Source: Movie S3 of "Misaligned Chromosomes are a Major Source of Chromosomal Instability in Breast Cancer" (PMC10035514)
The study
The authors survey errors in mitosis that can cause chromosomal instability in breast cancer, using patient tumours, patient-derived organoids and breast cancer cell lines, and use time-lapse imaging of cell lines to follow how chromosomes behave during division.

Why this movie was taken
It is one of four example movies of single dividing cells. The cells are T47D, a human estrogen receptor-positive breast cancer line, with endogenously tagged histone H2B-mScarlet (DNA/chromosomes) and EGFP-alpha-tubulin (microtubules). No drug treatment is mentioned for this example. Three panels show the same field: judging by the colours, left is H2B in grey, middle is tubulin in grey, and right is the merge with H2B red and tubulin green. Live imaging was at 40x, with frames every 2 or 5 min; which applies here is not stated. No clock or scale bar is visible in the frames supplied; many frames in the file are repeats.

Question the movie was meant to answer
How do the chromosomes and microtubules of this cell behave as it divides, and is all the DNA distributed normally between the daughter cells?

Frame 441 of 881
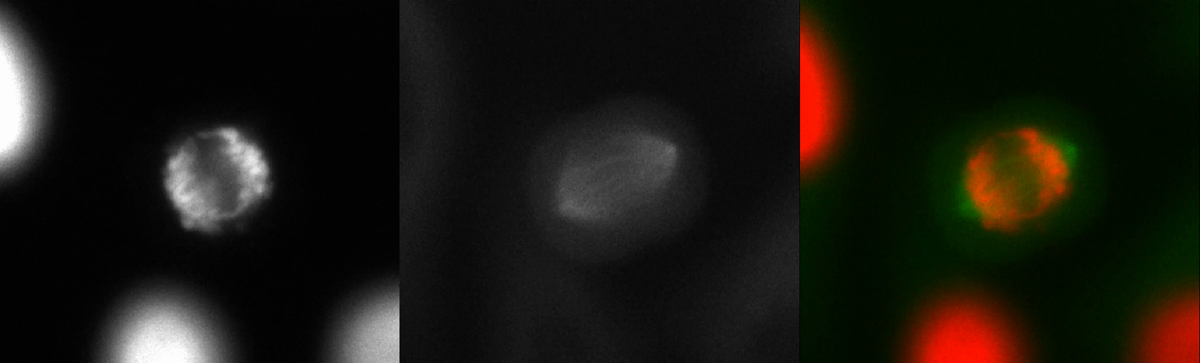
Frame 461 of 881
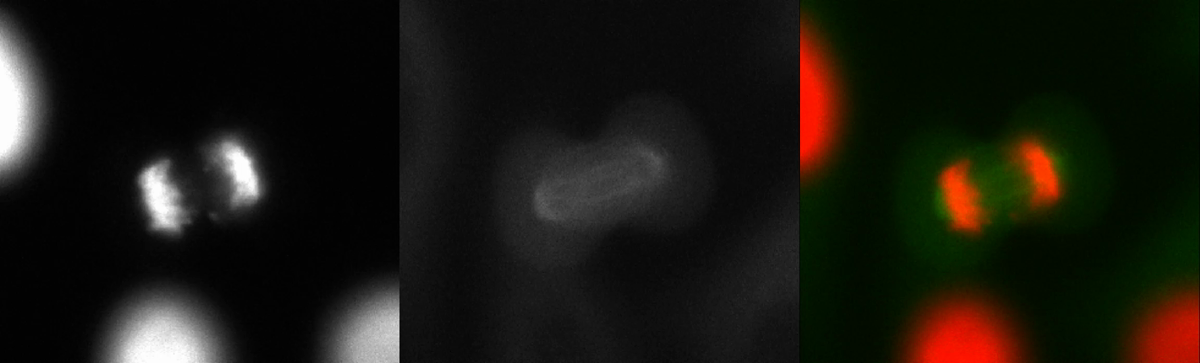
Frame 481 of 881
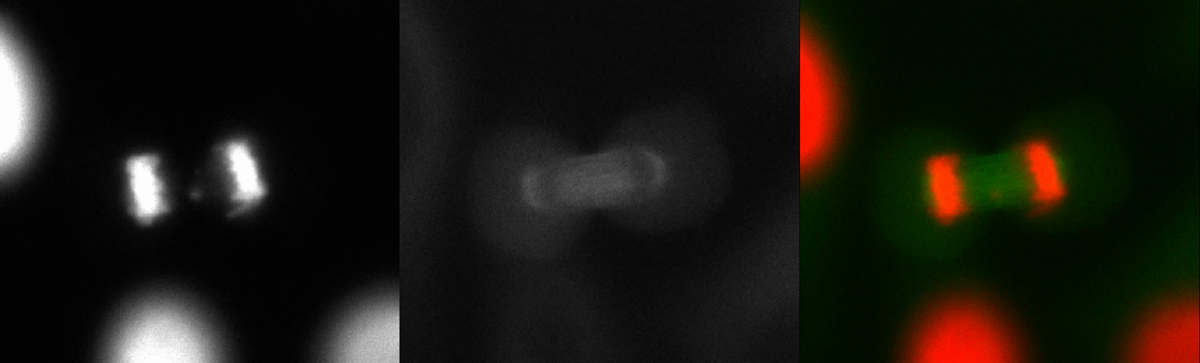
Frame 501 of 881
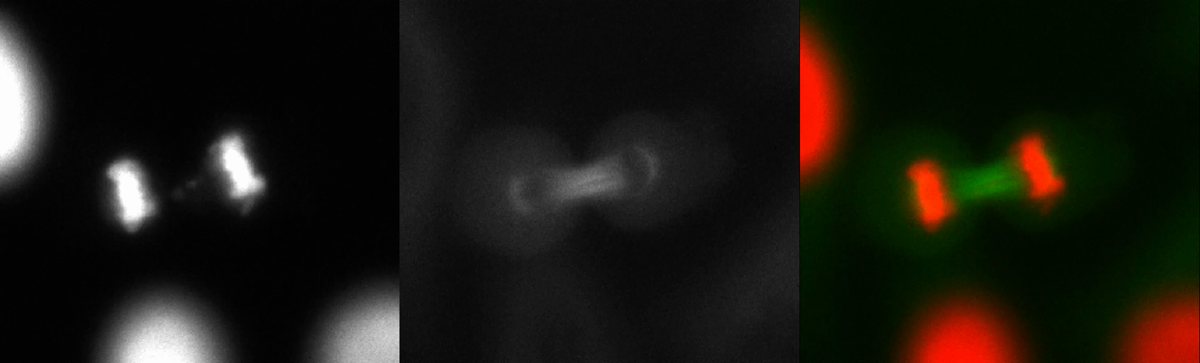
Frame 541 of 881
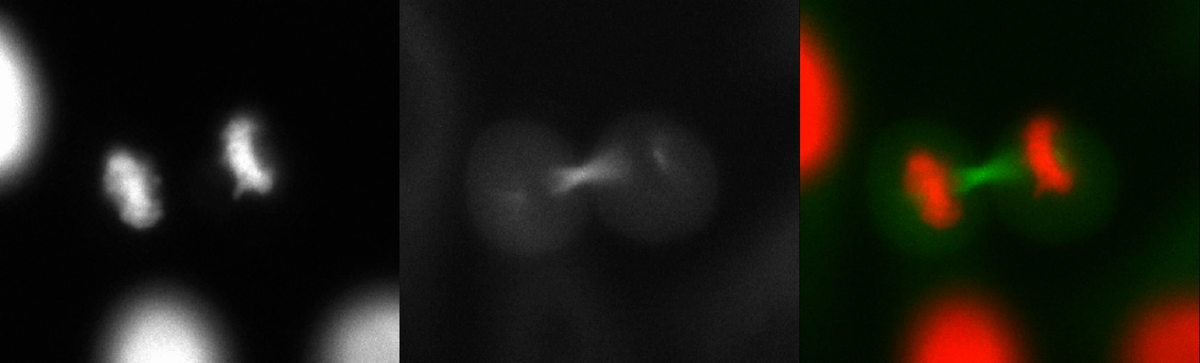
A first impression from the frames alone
Stray midzone DNA becomes two near-equal foci that move toward opposite daughters. Seen: one small H2B body with a much dimmer speck beside it lies midway between the masses (478-481). Two small foci follow, aligned along the pinching central spindle (501-503). By 529 they are well apart, one near each mass. The earlier notes estimated that each focus carried a little under half of the first body's signal. Inference: this looks like delayed, symmetric segregation in the midzone after the main masses have gone. Late-separating sisters, paired acentric sister fragments, or the retracting ends of a snapped ultrathin bridge would all fit. Established: a merotelic lagging chromatid usually stays a single body, so symmetric parting is a different signature. It could mean that either midzone microtubule flux or residual kinetochore fibres can still sort DNA during furrowing.

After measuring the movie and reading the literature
Two DNA specks part late toward opposite daughters
In one dividing breast cancer cell, two small specks of left-behind DNA moved in opposite directions toward the two daughters after the chromosomes had separated, but a single flat view every two minutes cannot prove that one piece split into two.

No z-stack, centromere or bridge marker exists for this movie, so whether one body split, and by what force, is untested. What is seen is one event in one of four filmed cells.

After the main chromosome masses have separated, this T47D cell leaves small pieces of H2B-positive DNA in the central spindle. The file repeats each image for 20 frames, so the event is four images 2 min apart by the clock in Fig 5D. At 481 one body lies midway, with a dim speck beside it. At 501 two foci lie along the spindle; at 521 they are further apart. Between 501 and 521 the foci separate from about 18 to 39 px while the masses separate by 9 px, and each closes on its own mass. At 541 a spot sits on the edge of the left mass and the right focus is no longer separate.

Did one become two? Apertures corrected for the local offset give each focus about half of the body, at both times. Gaussian fits disagree, at 1.6:1 with falling summed flux, but injected spots show that the fits are biased differently in each image. A two-body fit at 481 failed. On balance I give a true parting about 0.45.

Depth is the main objection. A haze of out-of-focus H2B sits beside the foci and stays with the right daughter, where one and then two sharp spots appear later. A second body of the right brightness could hide in that haze. The paper's Fig 5D shows this cell at the same times with a different pattern, a streak toward the right mass and then a speck low and to the right, which I take to be another focal plane. More stray DNA was present than the movie shows in focus.

None of the three other movies repeats the detached, clean parting. The normal cell has no central midzone spots. The misaligned cell has several unequal ones. The bridge cell also gives a near-equal pair when its thread snaps, so symmetry alone is not diagnostic, although its ends stay attached to the masses.

The paper calls this a lagging chromosome and its stills stop at 44 min; the passages read do not mention two foci. Late opposed parting of acentric sisters is known in fly neuroblasts, and late rescue of lagging kinetochores in human cells. This is one suggestive further case, of modest interest; the authors' original focal planes, if kept, would settle the count.

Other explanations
1. Independent bodies at different depths, the second coming into focus (about 0.35). For: haze, Fig 5D pattern, 461 already has two lower-rim protrusions, and the spindle axis rotates between images. A body as bright as the second focus blurred to sigma 12 px would peak at only 2.2 grey levels, hidden in haze of 12-23. Against: the 481 body must also lose about half its aperture signal by coincidence. Loss of haze could not be tested because glare from the masses dominates.

2. Retracting ends of a snapped bridge (about 0.15). For: in S4 a bridge gives a spot at 0.50 and then a near-equal pair at 0.37 and 0.64, so symmetry alone does not separate the two readings. Against: no thread is seen here, the foci are detached, and in S4 the ends stay attached. An ultrafine bridge without H2B is not excluded.

3. Noise, compression or repeated frames (under 0.05). Against: amplitudes are tens of times the noise; repeats were identified.

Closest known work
PMC7886193 (passages opened), the nearest: in Drosophila neuroblasts, acentric sister fragments lag, separate late and go to opposite daughters. Same: late opposed parting, rejoining the masses. Differs: induced acentrics, fly cells, marked telomeres, fast imaging. What is left as new is only one untreated human cancer cell with a similar look, without proof of sister or acentric identity.

PMC8629432 (passages opened): in human cells most lazy kinetochores are corrected in anaphase, depending on Aurora B. Same: delayed DNA rejoins. Differs: kinetochores tracked in 3D.

PMC6505630 (passages opened): in PtK1 cells, sisters of micronuclear chromosomes separate, lag and can end in the same daughter. Same: two lagging sister bodies. Differs: direction.

PMC10307639 (abstract only): acentric fragments cluster and go to one daughter. PMC10082326 (abstract opening only): a review of anaphase error checking.

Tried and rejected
- Two-Gaussian fit of the 481 body: the second component became broad background (sigma at its 12 px limit), so two bodies were not resolved.
- Gaussian flux as a measure of halving: injected spots show a bias that changes between images, and one later spot varies from 1136 to 2142. Only 5 injections fitted the 481 midzone, 11 at 501 and 18 at 521.
- Linking the 461 knob at (213,216) to the 481 body: it could be the tip of the right mass's trailing arm, near (230,215) at 481 by eye.
- Haze depletion: dominated by glare.
- Chromosome-size estimate: masses saturated and display scaling unknown.
- Calling the later right-daughter spots the same foci: the link is lost between 541 and 681.
- My first probability for a true parting (0.3) was raised to 0.45 after the injection test.

